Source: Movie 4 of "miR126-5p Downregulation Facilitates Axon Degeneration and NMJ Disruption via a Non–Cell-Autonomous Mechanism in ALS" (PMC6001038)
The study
The authors grow mouse spinal cord explants and primary muscle cells in two separate compartments of a microfluidic chamber, joined by parallel microgrooves that axons can enter. They ask how muscle cells with or without ALS-linked mutations affect motor axons.

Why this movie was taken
It is the control of a pair; the other movie uses SOD1-G93A myocytes. Here the myocytes come from adult (P60) littermates (LM) without the SOD1-G93A transgene. The explant is from a healthy HB9::GFP embryo, so motor neurons and their axons express GFP (green). Myocytes are not labelled. The single panel shows the microgroove compartment; the distal compartment with the myocytes lies towards the top. Recording began once axons had reached the grooves. The printed clock runs from 0 to 535 min in the frames supplied; the text describes 16 h recordings. The frame interval is not stated. Scale bar 50 µm.

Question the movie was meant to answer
What do motor axons in the microgrooves do over time when control myocytes are in the distal compartment?

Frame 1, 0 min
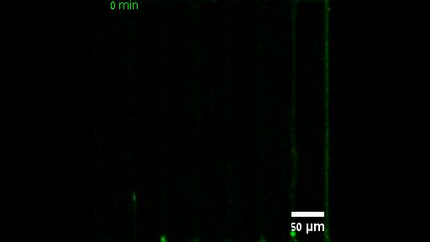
Motor neurons in the spinal cord explant, whose cell bodies lie out of view on the proximal side, are extending axons toward a compartment of healthy adult myocytes at the far end of the grooves. At each axon tip a growth cone pulls forward by actin-driven protrusion and adhesion, while microtubules and transported membrane build the shaft behind it. The groove walls limit the choice largely to advance, pause or retract. Muscle is known to release both supportive factors, such as GDNF and BDNF, and repellents, such as semaphorins, so the movie asks how axons behave when that supply comes from non-mutant muscle. The myocytes are unlabelled and lie beyond the field, so their influence must be read from the axons.

The axons start at different stages. HB9::GFP fills two continuous processes that already span the field, one clearly brighter, perhaps because it is thicker or a bundle of several axons. A swelling partway along the dimmer one could be a varicosity or a second growth cone following the first. In another groove, a lone axon ends in a bright, probable growth cone about 70 µm into the field on a faint shaft. Several other bright tips sit at the proximal edge, apparently just arriving. One frame cannot show which are moving.

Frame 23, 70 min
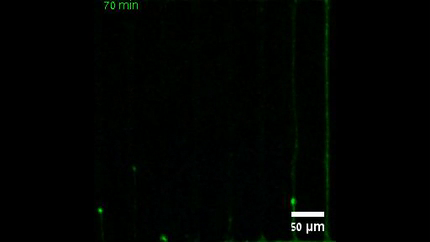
Motor axons are growing toward the myocytes, with small reversals on the way. The lone axon advances about 43 µm in 70 min, but its tip drops back about 7 µm at 40 min and 8 µm at 65 min, each loss regained 5 min later. A newly arrived axon enters the outermost groove at about 10 min and extends nearly 50 µm, trailing a thin shaft and nearly pausing around 35–45 min. Such saltation is typical of growth cones, which alternate between gripping the substrate and letting microtubules fill the new ground. The dips could be slight contraction when grip fails, or GFP-filled cytoplasm shifting within the cone.

A bright bulb also climbs about 50 µm along the dimmer established axon, most of it in the first 40 min. Its mean pace, roughly 40 µm/h, matches the free tips and is far below fast vesicle transport, so it is probably a follower growth cone using the pioneer as its track. The swelling higher on that axon hardly moves, which favours a varicosity or bend over an advancing cone.

Another tip remains at its groove entrance, changing shape without net advance. Elsewhere a faint process enters by about 35 µm, in a groove where dim signal already reaches much farther, perhaps an earlier axon. The shared forward bias fits permissive or supportive muscle, but intrinsic outgrowth and groove confinement could produce it too.

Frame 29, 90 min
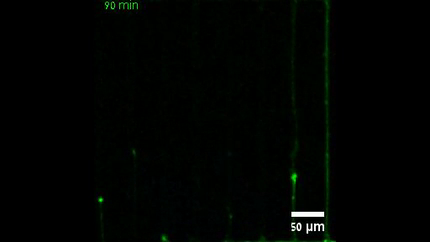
The follower growth cone on the dimmer established axon stalls, then surges. From 70 to 85 min it gains only about 3 µm while broadening and tilting from side to side, as if probing and re-gripping its track. By 90 min it is about 34 µm further on, with a brighter shaft behind it and a small bead near the stall site. That new shaft strengthens the follower-axon reading, since a travelling bolus need not leave a GFP-filled process. The leap, nearly 7 µm/min, is fast for a growth cone, so the earlier pace argument weakens. Sudden de-adhesion releasing stored tension could contribute. A growth-cone-like actin wave within the pioneer is less likely, because in hippocampal neurons such waves travel at about 2–3 µm/min (PMC5741660).

The free axons advance more evenly: the lone one about 25 µm, quickening after 80 min, and the outermost about 16 µm. The tip at its groove entrance remains stalled. Neighbours therefore differ under the same muscle supply, suggesting local adhesion or cytoskeletal state sets each axon's timing.

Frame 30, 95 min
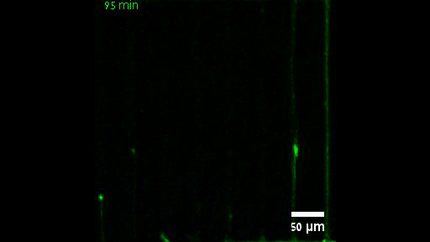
The follower on the dimmer established axon surges again, and the bright bulb moves about 40 µm toward the myocytes in 5 min. It lengthens along the groove and leaves a continuous GFP-filled shaft behind, as expected of a streamlined growth cone running along a pioneer. Its roughly 8 µm/min, now over two successive intervals, is well above usual mammalian growth-cone speeds. A single release of stored tension is therefore less convincing, and low-resistance sliding on the axon membrane, or a moving mass of cytoplasm within the pioneer, remain possible. The bulb now sits where the fixed swelling or bend was, so it may be passing or merging with it.

The free axons gain only about 3–4 µm each, so the surge is not shared. The tip at its groove entrance stretches into a slanted process, probably reorienting, but has barely entered. Such axon-specific bursts point to local track and cytoskeletal state more than to a pulse of muscle signal.

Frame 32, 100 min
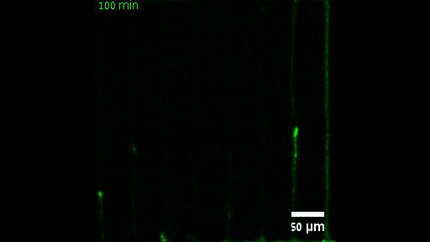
The follower growth cone on the dimmer established axon keeps running toward the myocytes but slows, advancing about 27 µm in 5 min compared with roughly 40 µm in the interval before. It stays compact and elongated, as expected when a growth cone glides along an axon with little lateral spreading.

Behind it the GFP-filled shaft is now uneven, with a bright bead near where the bulb's rear was at 95 min. The bead could be cytoplasm left behind as the cone consolidates into axon, or the pioneer's fixed varicosity showing again. Either way, the bulb has moved past that site rather than stopping or merging there. The persistent shaft favours a follower axon, though a cytoplasmic wave inside the pioneer is not excluded.

The outermost axon gains about 5 µm and the lone one only 2–3 µm. The slanted process at the groove entrance shortens without entering, probably still probing. Fast growth therefore remains confined to one track, despite the shared muscle supply.

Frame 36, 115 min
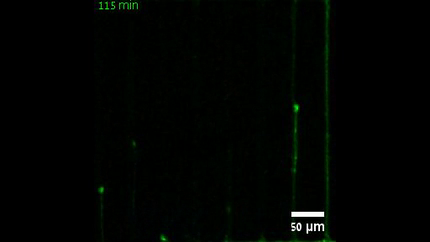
The follower growth cone ends its run and returns to ordinary outgrowth. It covers about 24 µm in the first 5 min, then only some 6–7 µm in each of the next two intervals. As it slows, its streamlined bulb rounds up and broadens, as at the earlier stall, probably because it is re-gripping the substrate while actin spreads the front.

The bead behind it stays put while the cone moves on, so it is more likely a deposit or fixed varicosity than travelling cargo. The GFP-filled shaft persists, and the cone sits slightly to one side of the pioneer, both favouring a separate follower axon. However, the bright shaft dims abruptly behind a second fixed bead, so redistribution of cytoplasm along an existing process remains possible.

The lone and outermost axons gain about 8 and 6 µm, and a faint axon in another groove about 11 µm. The entrance tip stays stalled. Growth toward healthy muscle thus continues without visible retraction, though the muscle's contribution remains unproven.

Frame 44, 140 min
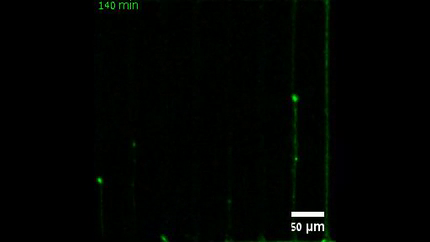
Growth toward the healthy muscle continues at ordinary pace. The follower growth cone gains about 14 µm in 25 min and the outermost axon about 15 µm, so the follower has lost its earlier advantage. Its cone stays broad, and its front shifts back over the pioneer, probably probing for grip on that axon's membrane.

The lone axon makes no net progress: its bright tip gains about 5 µm, drops back roughly 12 µm by 135 min, then recovers. This may be a brief partial retraction, or GFP-filled cytoplasm shifting within a cone that stays attached. In the faint groove, the bright spot gains about 10 µm early and then holds. A dim process extends ahead of it, so it may not be the leading tip. The entrance tip remains stalled.

The upper bead on the follower's shaft persists, but the lower one I called fixed has faded, suggesting transient cytoplasm. A sideways kink also comes and goes, perhaps slack or shifting contact with the pioneer.

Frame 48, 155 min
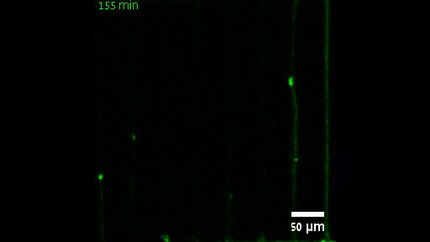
The follower growth cone makes another burst and brake, this time crossing its groove. It gains about 15 µm by 145 min, then 8 and finally 2–3 µm, with its bulb elongating and the shaft behind it bending diagonally to one side. The pioneer ahead lies along that same slant, so the follower is probably tracking its membrane, though steering by a groove wall could look alike. The upper bead barely moves while the cone advances about 25 µm, so axon is being added or stretched beyond the bead rather than the whole shaft being dragged forward.

The lone axon holds until about 150 min, then advances some 9 µm, past its previous limit, so its earlier setback was temporary. The outermost axon dips slightly before a net gain of about 5 µm, and the faint groove's bright spot gains about 8 µm behind its dim process. The entrance tip broadens into a lobed shape without entering, probably still probing. Pauses and bursts remain unsynchronised, favouring axon-intrinsic or local control of timing.

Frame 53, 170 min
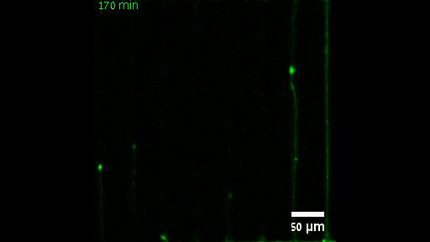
The lone axon now makes the clearest retraction so far, even though the muscle is healthy. Its tip drops back about 17 µm by 160 min and a few more by 165, then recovers about 7 µm, ending roughly 14 µm behind its 155 min position. The shaft behind it becomes beaded and easier to see, as expected if actomyosin contraction outpaces adhesion and axoplasm is pushed back into the shaft. A thin, dim process could still hold the ground ahead. This larger setback makes true retraction likelier than shifting cytoplasm in the episode before 140 min.

The follower gains about 17 µm in two steps around a near stall at 160–165 min, when its cone throws out a side lobe, probably probing before it advances. The upper bead stays fixed. The outermost axon gains about 14 µm, fastest at the end. The faint groove's spot makes no net progress, and the entrance tip reorients without entering. Retraction in one groove beside growth in others argues against a shared repellent pulse and shows that occasional retraction does not require mutant muscle.

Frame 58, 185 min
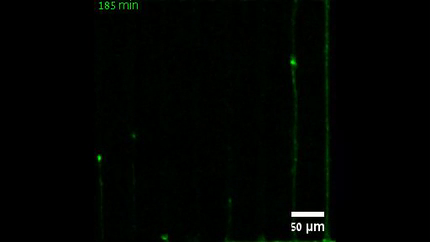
The lone axon re-extends after its setback, so that retraction was a reversible phase of growth and not the start of withdrawal. Its tip gains about 16 µm, quickening in the last 5 min, and regains roughly its 155 min position. The shaft just behind it turns thin and dim again, as expected if axoplasm pushed back during retraction redistributes or the axon is stretched.

The follower makes its usual burst and brake: about 8, then 4 µm, then nothing, with its cone finally sending a dim front ahead and a lobe to one side. Its diagonal shaft straightens by 185 min as the cone returns toward the pioneer's line, probably through tension or renewed contact with that axon. The outermost axon gains about 14 µm.

The faint groove's bright spot slides back about 8 µm, while very faint signal persists far ahead. This could be a retracting follower or a varicosity moving within a longer axon. The entrance tip remains stalled. Healthy muscle therefore coexists with net growth and small, unsynchronised reversals.

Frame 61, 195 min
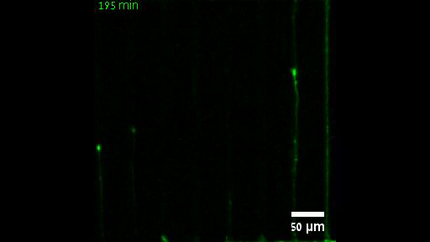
The follower growth cone now retracts, its first clear reversal after repeated advances toward healthy muscle. By 190 min its compact cone has broken into a string of GFP-filled beads, with the front about 8 µm back and the rear mass much farther behind. By 195 min the front has dropped another 7 µm or so, and most of the GFP is gathered there again, with a smaller bead behind. The shaft bows to one side while an older bead farther back stays fixed, as expected if the tip lost grip and actomyosin contraction pushed slack and cytoplasm into a still-anchored axon. The pioneer's dim process persists ahead, so this is not withdrawal of the whole track, although cytoplasm flowing back within one axon could look similar.

Meanwhile the lone axon gains about 8 µm and the outermost about 15 µm, faster in the second half. The faint groove's spot dims without clear advance, and the entrance tip remains stalled. Retraction again affects one axon while others grow, favouring local loss of adhesion over a shared muscle-derived repellent.

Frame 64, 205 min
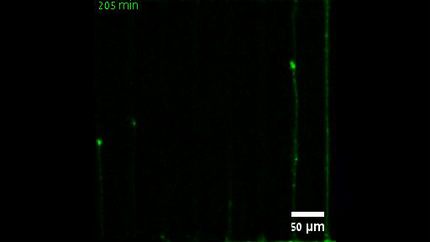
The follower growth cone recovers from its retraction, so that reversal, like the lone axon's earlier one, was a temporary setback on the way toward healthy muscle. Its front regains about 7 µm by 200 min and 3–4 µm more by 205, most of the ground lost. The cone first lengthens along the groove, then broadens and tilts to one side as it slows, probably re-gripping and probing. The sideways bow in its shaft eases while the older bead behind stays fixed, as expected if the advancing tip takes up slack between itself and an anchored region.

The lone axon gains about 11 µm and the outermost about 9 µm, while the faint groove's spot makes no progress. At its groove entrance the stalled tip loses most of its visible GFP, leaving a small spot. It has probably pulled back toward the explant, although its main body may simply lie beyond view. Reversible retraction and failed entry thus coexist with continued growth beside healthy myocytes.

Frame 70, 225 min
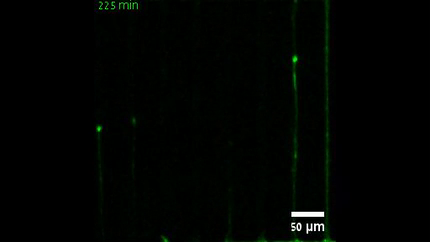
The outermost axon makes steady progress toward healthy muscle while the lone axon switches repeatedly between extension and retraction. The outermost tip nearly pauses, then surges about 9 µm by 215 min, reaching about 20 µm net. The lone tip drops back about 5 µm, regains 8–9, loses about 9 and recovers it, for only 3–4 µm net. Its axoplasm briefly beads behind the cone, consistent with protrusion and actomyosin contraction being closely balanced, although shifting GFP within an attached cone could contribute.

The follower creeps ahead, slips about 4 µm by 220 min, then advances to about 9 µm net. GFP collects in a bead behind the slipping cone and then spreads into an elongated shaft segment, resembling a milder version of its earlier retraction. The older bead I called fixed drifts about 5 µm forward, so that shaft is probably stretched or pulled slightly, or the bead is mobile.

In the faint groove, the bright spot gives way at 215–220 min and its GFP falls back some 25 µm into a diffuse stretch of shaft, while dim signal persists far ahead. A follower tip probably retracts there along an earlier axon, though backflow within one axon could look similar. The GFP-filled entrance tip reappears, so its withdrawal was temporary.

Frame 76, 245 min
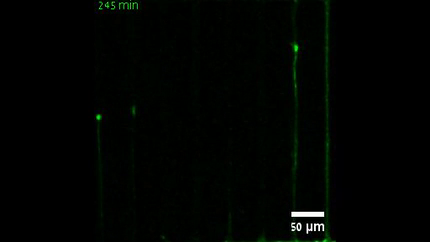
The three motor axons followed here all grow toward the healthy muscle, gaining about 16–18 µm each, but their timing still differs. The follower begins with another small setback: its main GFP mass drops about 5 µm by 230 min and stretches into the shaft. It then gains roughly 10, 3 and 11 µm. During the slower step, its shaft bows sideways behind the tilted cone. It straightens with the next surge, as expected if renewed traction takes up slack. The cone ends with a side lobe, probably probing. The lower bead I thought had drifted forward disperses into a diffuse segment by 245 min, so its earlier shift may have been moving cytoplasm rather than stretched shaft.

The lone axon now advances without a visible setback until slowing at the end, so its back-and-forth phase was temporary. The outermost axon also grows steadily. The entrance tip fades to a small spot again, and the faint groove shows no clear advance. Similar net gains fit a shared permissive environment, but intrinsic outgrowth could also explain them.

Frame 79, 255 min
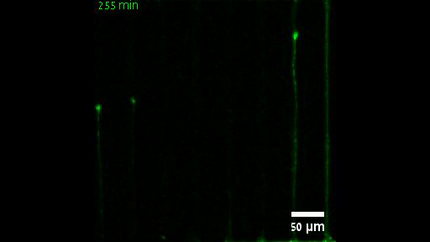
The three tracked axons keep growing toward the healthy muscle, gaining about 15–18 µm each in 10 min with no visible retraction, a faster shared spell than before. Their timing still differs: the lone axon makes most of its gain (about 12 µm) by 250 min and then nearly stops, while the outermost gains about 5 then 10 µm. Such offset bursts favour local control within a permissive environment.

The follower gains about 8 then 10 µm. Its cone loses the side lobe and becomes compact, probably because protrusion has focused along its track. The main sideways bend in its shaft stays within several µm of its earlier place while the cone moves on, so the stretch between them lengthens from about 30 to more than 40 µm. Axon is therefore probably added or stretched ahead of a bend that is held in place, perhaps by contact with the pioneer or groove wall, and the whole distal shaft is not being towed.

The entrance tip remains a small spot, and the faint groove shows no clear advance.

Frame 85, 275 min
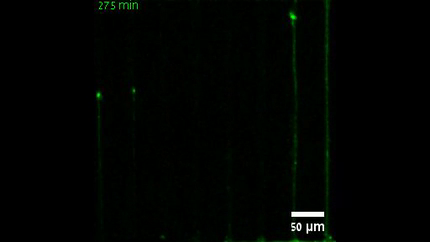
The three tracked axons keep extending toward the healthy muscle without visible retraction, now about 20 min more of net growth, but their shared fast spell is fading. The outermost axon gains about 19 µm and the lone axon about 15 µm, both slower than in the previous 10 min. The lone one makes nearly half its gain by 260 min and then creeps.

The follower gains about 29 µm in fairly even steps of 6–9 µm, unlike its usual burst and brake, suggesting adhesion and protrusion are better balanced. Its cone keeps changing shape, tilting to one side of the pioneer at 265 and 275 min, probably while probing the membrane or groove wall. The shaft bend stays near its earlier place and slowly eases as the cone leaves it behind, as expected if tension or the cone's sideways shift straightens the axon.

The entrance tip remains a small spot. In the faint groove, the dim far signal seems to drop back about 20 µm, near the limit of detection, so an early axon there may be retracting slightly. Unequal growth and this possible setback beside the same muscle still favour local control of speed.

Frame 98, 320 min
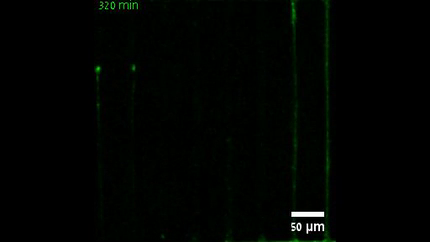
The follower growth cone completes its crossing of the visible groove, reaching the far edge by 290 min and leaving a beaded shaft in view at 295. By 305 min a bright bulb reappears about 20 µm inside that edge, then stretches forward again. This is most simply another temporary retraction, but with the tip out of sight, a second follower or returning cytoplasm is also possible.

The outermost axon gains about 40 µm and the lone one about 35, in bursts that do not coincide: the lone axon stalls at 290–295 min while its neighbour surges. A bead on the outermost shaft also moves forward some 18 µm but falls farther behind the cone. That fits a shaft being stretched and partly towed by cone traction, as described in other neurons, though slow transport could move it similarly.

In the faint groove, the dim far signal advances about 20–25 µm and becomes a clearer small spot by 310–320 min. This only returns it to about where it lay near 240 min, so it looks like recovery from a setback more than new ground. The entrance tip remains a small, unmoving spot. Sustained growth still prevails beside healthy muscle.

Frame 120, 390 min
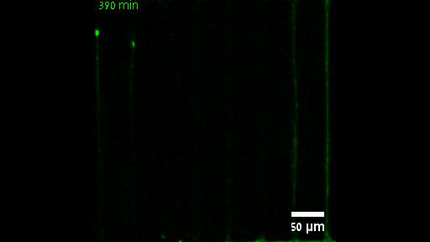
The outermost axon's growth cone keeps extending toward the healthy muscle, gaining about 55 µm in 70 min. It nets only some 7 µm between 330 and 355 min, with a slip of about 5 µm at 345, then covers about 30 µm by 375, becoming compact as it speeds up. Protrusion and adhesion are probably better aligned along the groove. The bead on its shaft barely moves while the cone advances, then blends into the shaft, weakening my towing idea and favouring shaft added or stretched beyond it.

The lone axon gains about 36 µm less smoothly. Its tip advances to 335 min, slips back about 9 µm by 340, with GFP collecting just behind, then jumps about 21 µm by 355. Slight contraction followed by renewed grip would explain this. The two slips come 5 min apart, but no other axon here visibly shares them, so coincidence is enough to explain them.

The follower's bulb leaves the field by 330 min and does not return, so the 305 min reversal was probably temporary. The faint groove's far spot dims but persists, creeping about 5 µm forward, so that axon has held its ground. The entrance tip stays an unmoving small spot, while another spot appears at a nearby entrance, possibly a new arrival. Brief reversals still give way to net growth.

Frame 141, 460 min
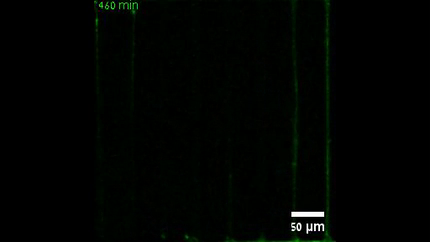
Both remaining tracked axons now all but complete their crossing toward healthy muscle, at unsynchronised pace. The outermost growth cone gains about 20 µm by 415 min, slows, and has reached the far edge of the field by 460, leaving beaded GFP in its distal shaft.

The lone axon makes one more real reversal. It gains about 9 µm, then drops back some 11 µm by 415 min while its neighbour surges. It recovers by 425 and then covers roughly 42 µm in 35 min. Its cone tilts and its shaft shows more clearly before the fast phase, probably because adhesion is re-established and axoplasm then follows the tip.

In the faint groove, the shaft becomes clearer behind a bead that stays put, favouring a varicosity in a longer axon over a moving tip. The newer entrance arrival swings sideways along the groove mouths with little entry, probably probing. Reversals remain brief and axon-specific, so these axons keep net growth without a visible shared repellent response.

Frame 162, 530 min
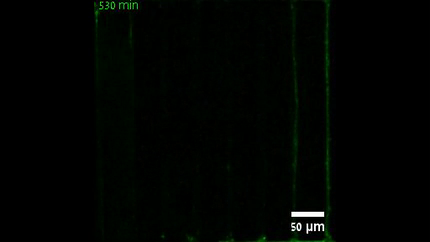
The lone axon reverses again near the far edge, so even a nearly completed crossing toward healthy muscle is not yet secure. Its bright tip runs out of view by 465 min, but by 485 GFP collects in the distal shaft and a front spot slides back into sight. By 495–500 min it is a string of beads, with the front about 40 µm inside the edge it had reached and the main mass some 20 µm farther back. This is the largest reversal of any tracked axon. It is also short-lived: the front starts forward again by 505–510 and nears the edge at 515–520, probably as contraction gives way to renewed grip, while the rear mass spreads and dims. Axoplasm draining back along a thin, still-attached process could look similar.

The outermost axon shows no matching reversal, though its tip is also beyond view. Its distal bead stays put, and from 505 min a second spot brightens about 10 µm ahead of it, so GFP is probably redistributing along the shaft and not riding forward as one bead. In the faint groove, the bead ends some 11–14 µm ahead, weakening my fixed-varicosity reading. Tips at the entrances brighten or change shape without clear entry, probably probing. The two established axons persist, so healthy muscle coexists with stable axons and occasional, unsynchronised reversals.

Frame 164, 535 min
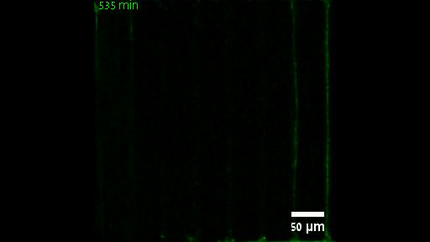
The established motor axons hold their positions beside healthy muscle in this last 5 min, with no clear new advance or retraction. The only possible directed change is in the lone axon, where the rear of the GFP-filled distal segment shifts about 10 µm toward the myocytes and dims. This fits axoplasm moving forward again as the axon recovers from its latest reversal, but one faint interval cannot separate that from flicker, and its tip remains out of view or too dim to follow. The follower and pioneer remain one continuous track with only small changes in beading, the faint groove's spot dims without moving clearly, and the entrance tips still do not enter.

Over the whole recording, three tracked axons crossed most of the field, with brief, unsynchronised reversals that mostly recovered. A fainter process fell back and did not clearly return, and other tips stalled or withdrew at the entrances. Healthy myocytes therefore allow sustained axon growth, but this control alone cannot show that they promote it. In an earlier chamber study, axons from such explants crossed the grooves more slowly without muscle cells (PMC4359927), which makes promotion plausible.

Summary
Motor neurons in the healthy explant extend axons through the grooves toward non-transgenic muscle. Their growth cones probably advance by protrusion, adhesion and addition of shaft behind, although HB9::GFP shows only where axoplasm lies.

At 0 min two processes already spanned the field. A probable follower growth cone ran along the dimmer one, surging at 85–100 min and reaching the far edge by about 290 min, with a further brief reversal near 305 min. The lone axon averaged about 36 µm/h and neared the edge by 460 min. The outermost axon entered at about 10 min, averaged about 47 µm/h (54 between 115 and 275 min), and reached the edge by 460 min.

Growth alternated with pauses and reversals. The lone axon dropped back repeatedly: 4–9 µm at 40, 65, 210, 220, 340 and 380 min, 12–21 µm around 135, 160 and 405, and about 40 µm at 465–500. The follower lost about 16 µm at 185–195 min, and the outermost axon only 4–5 µm at 145 and 345. These mostly recovered and were not synchronised: the 5 min steps of the lone and outermost axons were uncorrelated (r about 0.06). One bright process in the faint groove fell back at 215–220 min and did not clearly return, and an entrance tip probed for about 200 min, then withdrew by 255. By 535 min the newly grown axons were faint but still traceable distally.

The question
With control myocytes in the distal compartment, motor axons in the grooves mainly keep growing toward the muscle. They pause and retract briefly, usually recover, and do not show a collective withdrawal. The frames at 0, 115, 195 and 275 min show progressive extension of three axons, and those at 460 and 535 min show the near-complete crossing and its persistence.

The paired movie shows what withdrawal looks like. With SOD1-G93A myocytes, axons in six grooves also grew across the field, but from about 375 min they pulled back one after another, and by about 445 min few reached the distal part. The control axons show nothing similar over the same hours.

The movie answers the descriptive question clearly for these axons, but only partly for the population, because few axons entered, some tips stalled, and the clock stops at 535 min. It shows neither contact with muscle nor whether muscle promotes this growth, though axons from such explants crossed grooves more slowly without muscle in an earlier study (PMC4359927). One movie per condition cannot assign the difference to the muscle, so replicates and a muscle-free control are needed.

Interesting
1. The follower surged at up to about 8 µm/min (85–100 min) while the other growing axons advanced slowly. It may slide easily on another axon's membrane, or a mass of cytoplasm may move within one process. An actin wave is less likely, since these travel at about 2–3 µm/min in hippocampal neurons (PMC5741660). I am sure of the surge, but not of its cause. Sparse two-colour membrane labelling would separate these, and blocking axon adhesion molecules would test the track.

2. Reversals often came with GFP beading or pooling behind the tip, followed by re-extension (155–185, 190–205, 485–520 min). Local contraction against an anchored shaft could explain this; myosin IIA is generally linked to neurite retraction (PMC7563147). I am moderately confident; cytoplasmic backflow along a thin attached tip is the main alternative. Membrane and F-actin imaging, with blebbistatin, would test it.

3. Entrance tips probed for up to hours without clear entry beside axons that grew freely, and one then withdrew. Entry may be a separate step, limited by groove geometry, local adhesion or neuron subtype. The failure is clear, its cause speculative. Varying groove width and coating, and labelling subtypes, would test this.

